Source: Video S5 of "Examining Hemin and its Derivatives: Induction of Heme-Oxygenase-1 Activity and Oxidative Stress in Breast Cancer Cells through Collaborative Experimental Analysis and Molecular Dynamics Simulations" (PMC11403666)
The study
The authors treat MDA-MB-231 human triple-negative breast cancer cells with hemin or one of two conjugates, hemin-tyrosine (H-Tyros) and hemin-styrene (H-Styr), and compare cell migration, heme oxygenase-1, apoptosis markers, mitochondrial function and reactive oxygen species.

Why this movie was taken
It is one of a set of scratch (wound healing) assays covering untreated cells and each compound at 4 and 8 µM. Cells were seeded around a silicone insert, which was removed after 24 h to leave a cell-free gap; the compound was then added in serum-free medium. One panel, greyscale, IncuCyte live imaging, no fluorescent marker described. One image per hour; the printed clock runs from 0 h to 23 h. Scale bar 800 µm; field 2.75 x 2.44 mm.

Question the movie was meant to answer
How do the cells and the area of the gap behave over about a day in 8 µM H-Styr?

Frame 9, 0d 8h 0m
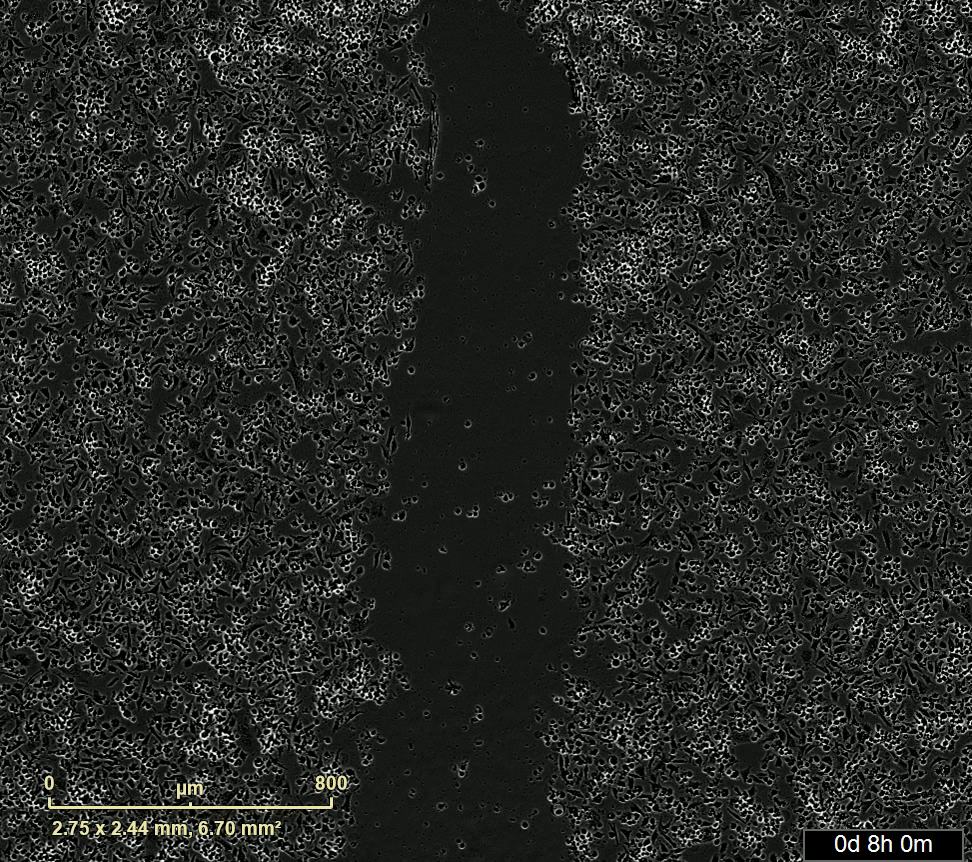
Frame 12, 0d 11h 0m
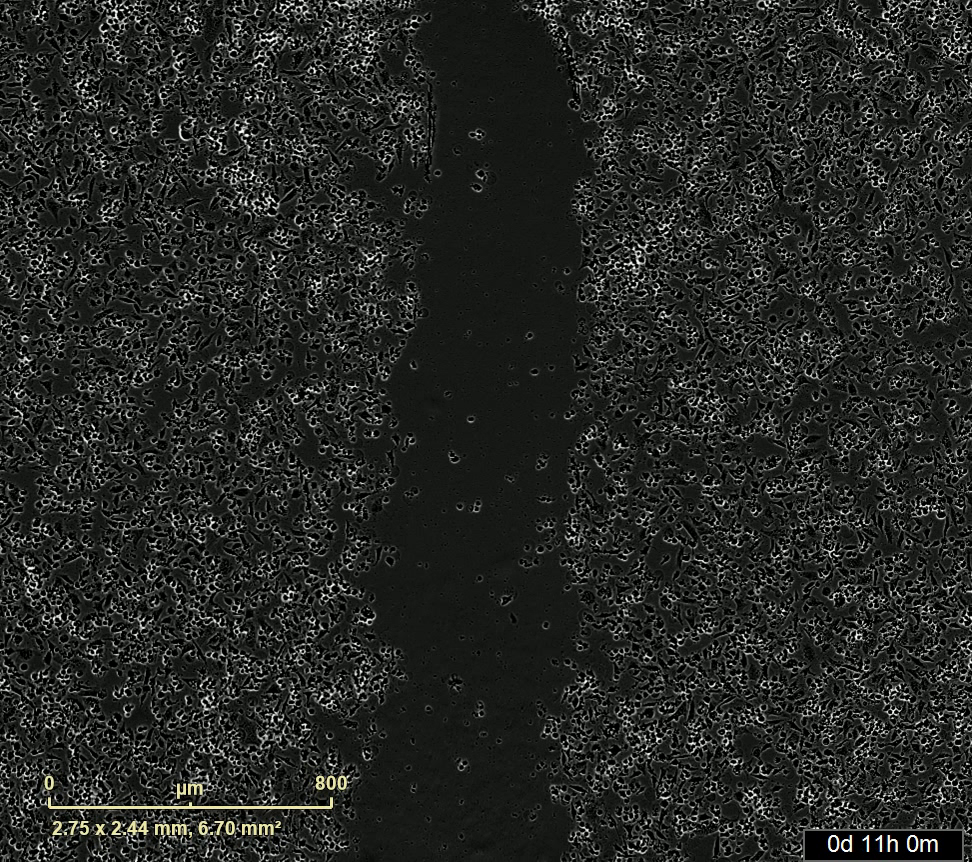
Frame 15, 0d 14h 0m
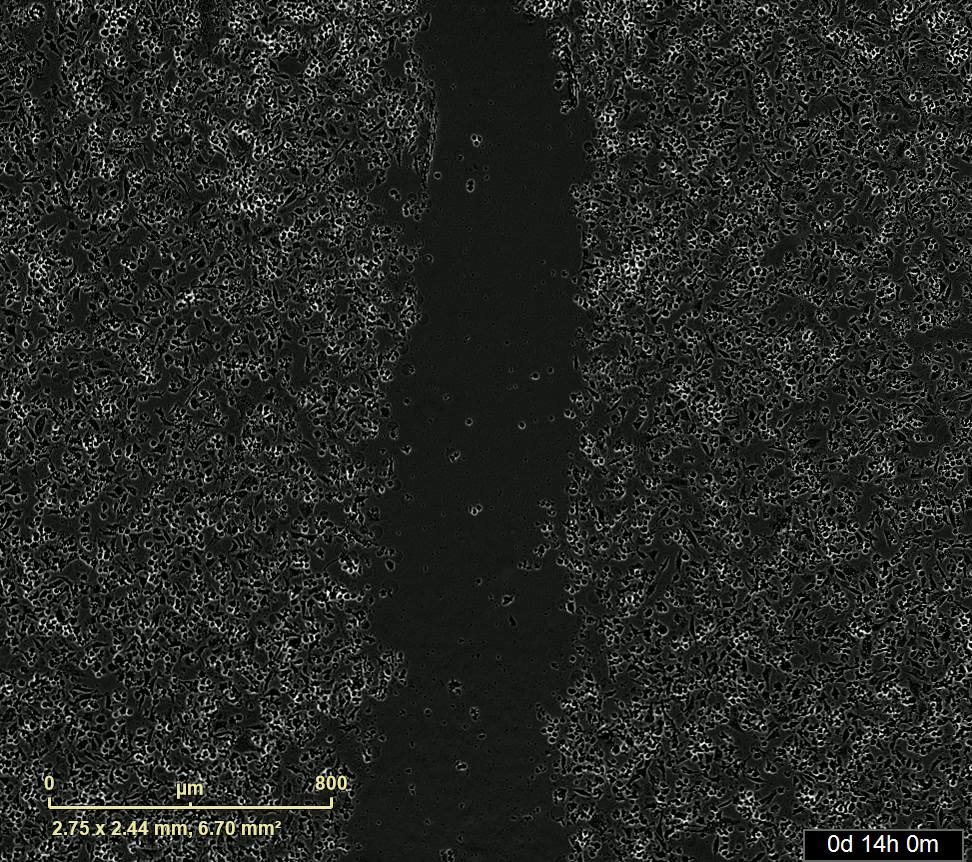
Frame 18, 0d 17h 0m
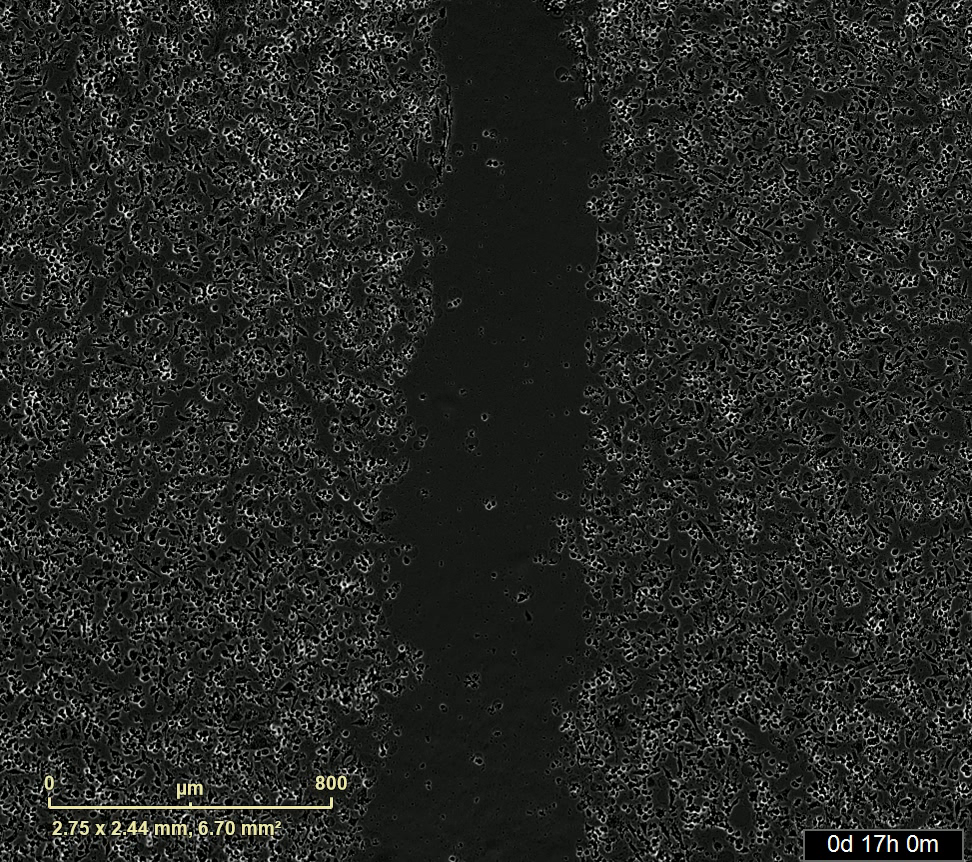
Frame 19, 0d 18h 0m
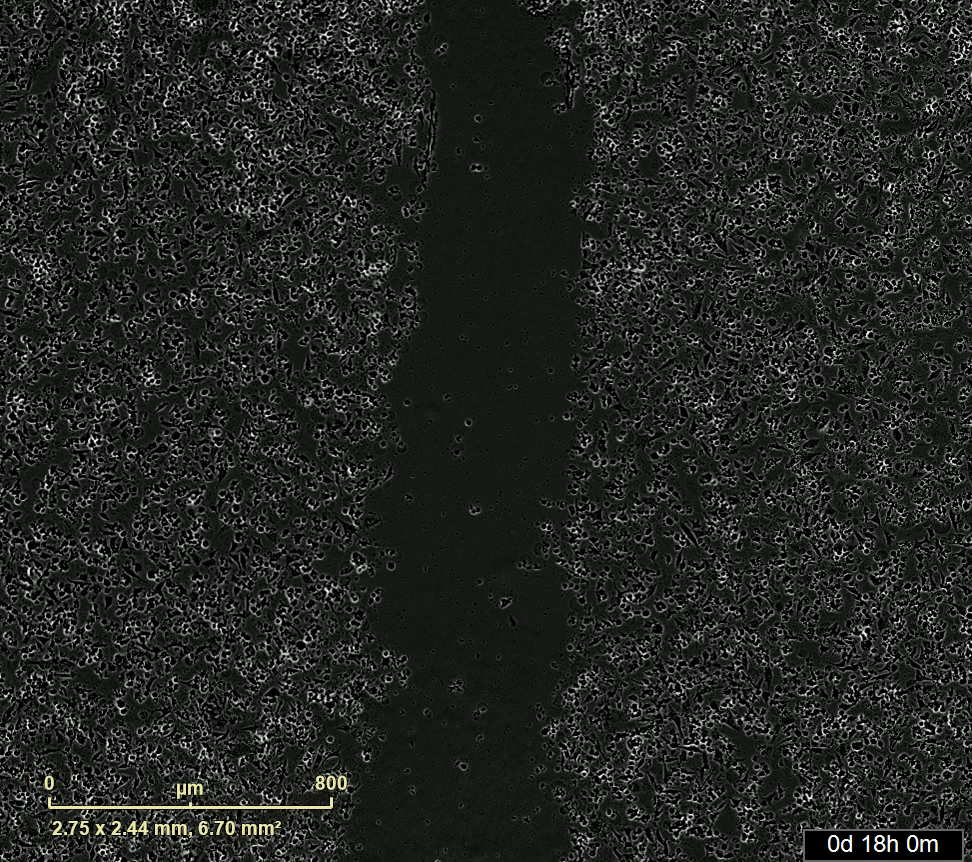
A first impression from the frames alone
Pale swollen bubbles beside shrunken dark cell bodies that stay attached. From about 8 h, some marginal cells carry pale bubbles 30-40 µm across beside a small dark body. One upper-gap cell becomes such a remnant by 17 h and keeps its place. Persistent large blebs on attached cells are known from lytic death, but late apoptotic cells can swell too. The background lists apoptosis markers, so a partly lytic death would matter to its interpretation. Hemin carries iron, so lipid-peroxidation-driven death is a plausible but untested route.

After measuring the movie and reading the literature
Cancer cells burst in a migration test
In the one well given 8 µM hemin-styrene, and in none of five other wells, the whole cell sheet dimmed and fell still within a day while some cells puffed out large pale bubbles, so the gap there probably stayed open because cells were dying, although no test for death was made.

Limits first. This is one well. No dye, ATP sensor or inhibitor was used, the bubbles could not be counted automatically, and the same-dose ROS movie was not opened because the movie limit was spent. Death and its cause are inferred.

The bubbles are real. I followed four cells. One at the upper right margin rounds up by 13 h, shows a ring at 15-16 h, and from 17 h is a smooth sphere 35 µm across beside a small dark body, the same size to 23 h. One in the gap does likewise. A third bubble vanished two hours after full size, leaving debris, and a fourth cell shrank to a remnant. So two of four kept a clear bubble. The first appear at 4-6 h, earlier than reported. A few small ringed cells also occur at 4 µM.

The stronger evidence is sheet-wide and appears in one of six movies. The similarity of the monolayer from hour to hour rises from 0.10 to 0.48; in five others it stays at 0.08-0.15. Contrast falls by about a quarter only here, while specks in the gap stay equally sharp. The gap is 99.8% of its first area, against 73.5% untreated; but a lively H-Tyros well also stayed open, so an open gap alone proves nothing.

Large lasting blebs on attached cells are a described form of lytic death. The paper offers a possible cause: on adding 8 µM H-Styr oxygen use drops, and ATP-linked respiration is almost zero after an hour. Against this, the calculated basal rate was higher than untreated, and visible death takes hours. Apoptosis ending in lysis is a serious rival: H-Styr gives the most cleaved PARP-1, although cleaved caspase-3 is below untreated. Lipid peroxidation is less favoured, since 8 µM hemin makes far more ROS yet its cells stay lively; it is not excluded, as DCF does not report lipid peroxides.

The paper describes inhibited migration and calls the doses cytocompatible. Its curve for 8 µM H-Styr goes flat after 18 h, which fits, but its mean of about 86% does not match this movie. With serum, in the transwell assay, the dose had no significant effect, which argues against general toxicity unless serum protects.

The morphology is ordinary. What remains is a caution: in this well, a migration result is probably a death result, at a dose described as safe.

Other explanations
A. Apoptosis ending in secondary necrosis, about 0.3. For: H-Styr gives the highest cleaved PARP-1 (about 2.5-fold) and, among treatments, the most cleaved caspase-3 (about 0.8 of untreated); followed cell 1 rounds before swelling. Against: cleaved caspase-3 is below untreated, and cells stay attached with one large bubble. May coexist with the main explanation.
B. Ferroptosis or lipid peroxidation (the first reader's route), about 0.12. For: iron porphyrin; hemin strengthens erastin-driven ferroptosis in triple-negative cells; the paper raises ferroptosis as possible. Against: 8 µM hemin makes far more ROS than 8 µM H-Styr, yet its sheet stays lively. DCF does not report lipid peroxides, and the authors report higher uptake of H-Styr, so it is not excluded.
C. Necroptosis or pyroptosis, about 0.05: no marker.
D. Serum starvation or light damage alone: unlikely; five movies described with the same medium and imaging stay lively.
E. A bad single well or a mislabelled file, about 0.1. The supplement lists Video S5 as 8 µM H-Styr, but one text sentence cites the same video number for H-Tyros, and the plotted mean wound area (about 86%) differs from 99.8% in this movie.
F. Focus or display artefact: rejected.

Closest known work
PMC6994697 (opened in passages) is nearest: label-free imaging of prostate cells in which lytic death shows persistent large or multiple small blebs, swelling and rupture on cells that stay adherent. Same morphology; different cells and drugs, no hemin. 
PMC11403666, the source (opened): same well; reports respiration loss and PARP-1 cleavage but reads the movie as migration. 
PMC9143660 (opened in passages): a non-toxic dose of hemin strengthens erastin-driven ferroptosis in triple-negative breast cancer cells; no H-Styr. 
PMC11842487 (not opened; listed): review of heme oxygenase and hemin in breast cancer. 
The authors' earlier viability papers (refs 36, 37, 42) were not found in checks and not read; they could already report H-Styr toxicity or its absence in serum-free medium. 
Left as new: only that this well's migration result is probably a death result at a dose called cytocompatible.

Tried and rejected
Automatic bubble count, failed: raw hits rose 154 to 352 in the main movie while controls ended at 110-168, but hits in dense monolayer are mostly false, and at the strictest threshold the counts did not separate (main 14 to 19, untreated 15 to 22); a blinded gallery was lost when that run timed out. Margin tiles were compared by eye, unblinded. Focus: rejected by speck contrast. Stage drift: jumps of 14-15 px do not explain the contrast loss. Gap area: detects visible closure (untreated 73.5%, 4 µM H-Styr 69.7%), but the lively 4 µM H-Tyros gap also fails to close (106%), so an open gap is not itself evidence of death. These single-movie values disagree with the plotted means (4 µM H-Styr about 88%). The 8 µM hemin sheet also stills very slightly (correlation 0.09 to 0.15).

